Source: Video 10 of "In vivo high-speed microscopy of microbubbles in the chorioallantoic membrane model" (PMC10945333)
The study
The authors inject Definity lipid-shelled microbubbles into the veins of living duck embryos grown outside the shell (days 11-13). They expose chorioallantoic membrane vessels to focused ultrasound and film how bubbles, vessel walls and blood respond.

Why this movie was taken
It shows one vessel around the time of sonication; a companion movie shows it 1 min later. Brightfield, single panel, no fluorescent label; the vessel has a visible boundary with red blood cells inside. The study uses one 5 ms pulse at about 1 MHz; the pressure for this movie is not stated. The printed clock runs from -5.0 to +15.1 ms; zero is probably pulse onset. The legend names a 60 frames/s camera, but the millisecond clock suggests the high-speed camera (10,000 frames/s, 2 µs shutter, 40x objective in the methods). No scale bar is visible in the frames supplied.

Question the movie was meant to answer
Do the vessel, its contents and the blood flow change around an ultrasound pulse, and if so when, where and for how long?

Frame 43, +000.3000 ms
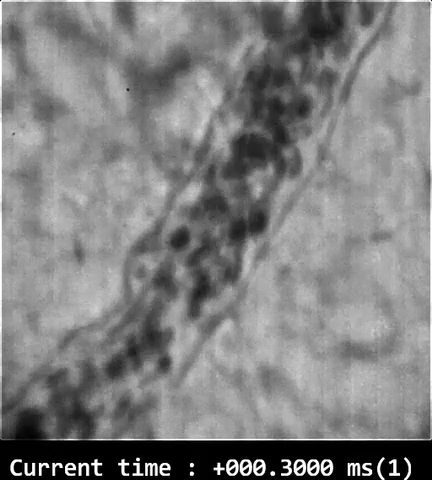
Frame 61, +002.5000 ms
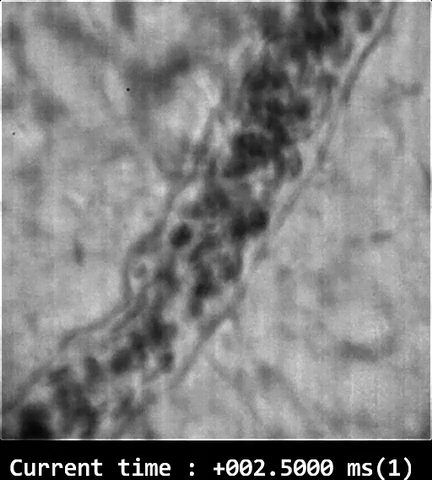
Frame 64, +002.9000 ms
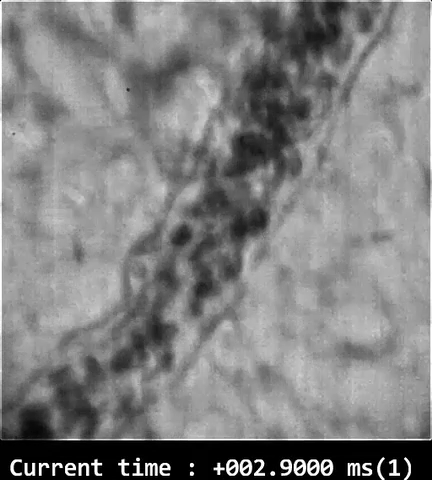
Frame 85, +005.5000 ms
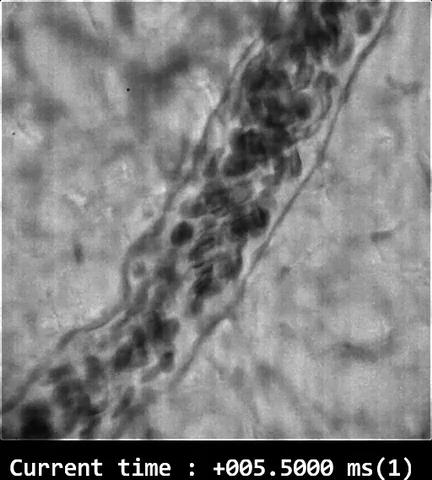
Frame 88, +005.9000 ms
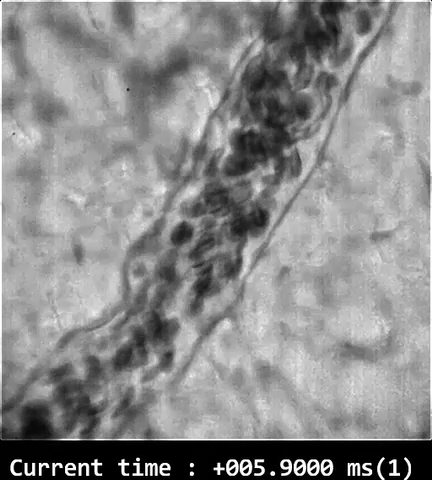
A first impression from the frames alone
The upper wall is pulled in, then swings out, and the segment stays about 5% wider without recoil. The wall opposite the pocket is drawn inward at 0.0 ms and swings back past its starting line by 0.3 ms. The segment then stays wider by about 5 to 6% (measured in the notes) to the end, while the lower vessel keeps its width. The widening persists when the focus shift reverses, so the tissue has at least two mechanical responses: one recoverable along the viewing axis and one in-plane that lasts at least 10 ms after the pulse. The companion movie shows a narrower vessel, so the sign later reverses. Wall yielding, packed blood holding the wall open, or slow viscoelastic return could each explain the retained width.

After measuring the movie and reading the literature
Vessel pinches, then stays about 4% wider
In one duck-embryo vessel, the upper stretch narrows in the first frame of the ultrasound pulse, then widens by about 4% over a few milliseconds and is still wide when the movie ends 10 ms after the pulse.

A short ultrasound pulse acting on microbubbles can pull a small vessel inward and then leave it stretched. The first reader saw this in one duck-embryo vessel and said the stretch did not recoil. I tracked both walls through the movie.

The key tests of cause cannot be run: no bubble is visible, there is one imaging depth, the pressure is not given, and there is no sham pulse.

The observation stands for this one vessel. At 0.0 ms, 9 of 10 positions in the upper segment are narrower, with both walls moving in; the median is -4.1%. At 0.3 ms and at the end, 10 of 10 are wider. The median reaches about 2% at 0.3 ms, then climbs with a time constant near 1.3 ms to 4.2% by the end of the pulse and 4.4% at 15 ms; baseline noise is 0.04%. Thus 'swings out' is half right. The width does not recoil, though the right wall alone drifts back by about 1 px. The widening is local: it fades lower down, and one well-matched position at y 244 shows none.

Focus was the main worry. The vessel blurs during the pulse and sharpens just after 5 ms, yet the width hardly changes then. A lasting local tilt remains possible. The size of the first pinch, seen in a blurred frame, is uncertain.

The blood hints at a cause. Within about 0.3 ms cells from below move some 18 to 21 px up towards the segment, and cells near the top move down. I infer a brief unseen bubble event that pulls in walls and blood and leaves the segment distended. The volumes do not support a simple filling account: in the fast phase the convergence is about four times what the widening needs, although in the slow phase they roughly agree. What holds the wall open is untested.

Of four other movies measured, retained widening is well tracked in one (half the field of S1), suggested in two with many failed positions (S3, S4, with contrary readings in S4), and absent in one (S2).

The source paper already reports the phenomenon. Figure 2C shows constriction then dilation, Figure S6 plots dilation at 1 s, and the text says all vessels were dilated at 1 s. This vessel appears only in Figure S8A, at 0 s and 1 min. Brain-slice vessels returned to size after a much shorter pulse; gels relaxed in 1 to 2 ms. What is left is a 15 ms time course from one vessel, so interest is low.

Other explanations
1. Different optical section through an unchanged vessel (the stated refuter; two-depth imaging cannot be done here). For: strong defocus at 0-5 ms. Against: width stays when sharpness returns; lower segment about +0.5%. Retained local tilt not excluded. About 0.15.
2. Defocus exaggerates the pinch at 0.0 ms. For: frame 41 is blurred, with doubled wall lines. Against: equally blurred frames 43-80 show the opposite sign. Sign likely right; size uncertain. About 0.15 for most of the pinch.
3. Radiation force holds the vessel open. For: slow rise while the pulse is on. Against: no fall after 5 ms. About 0.05 for the retained part.
4. Drift. Against: background about 1 px, mostly common; walls separate by about 4.7 px. <0.02.
5. Active muscle dilation. Against: widening is present by 0.3 ms, too fast for muscle (established knowledge). <0.01.

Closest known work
PMC10945333 (source; passages and figures opened) is the nearest: constriction then dilation (Fig. 2C) and lasting dilation (Fig. S6). Left as new: only the 0.1 ms-step course from 0 to 15 ms in one vessel.
PMC11798480 (opened, passages): brain-slice microvessel, 0.8 MPa, 15 cycles; distension exceeds invagination and the diameter returns (16.7 to 16.9 um, not different). Here it does not return within 15 ms, but the pulse is far longer.
PMC7605868 (opened, passages): bubble pushed against gel; fast then slow displacement over several ms, as in the two-step rise here, but relaxing in 1-2 ms.
PMC3087441 (Chen 2011): invagination and distension, known only through PMC11798480; could not be opened.

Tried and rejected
First background script failed, replaced by template correlation. My first volume check (inflow roughly equal to area gain) is withdrawn: it ignored the downward flow from the top and the timing; in the fast phase it is out by about four-fold. Averages for the middle of the vessel (about +3.5%) are rejected because of mislocks. S3 and S4 values are weak. 'Two mechanical responses' is not shown: the recoverable part is a focus change in the field during the pulse, not a measured wall property. 'The sign later reverses' rests on the paper's caption, not on a registered measurement.

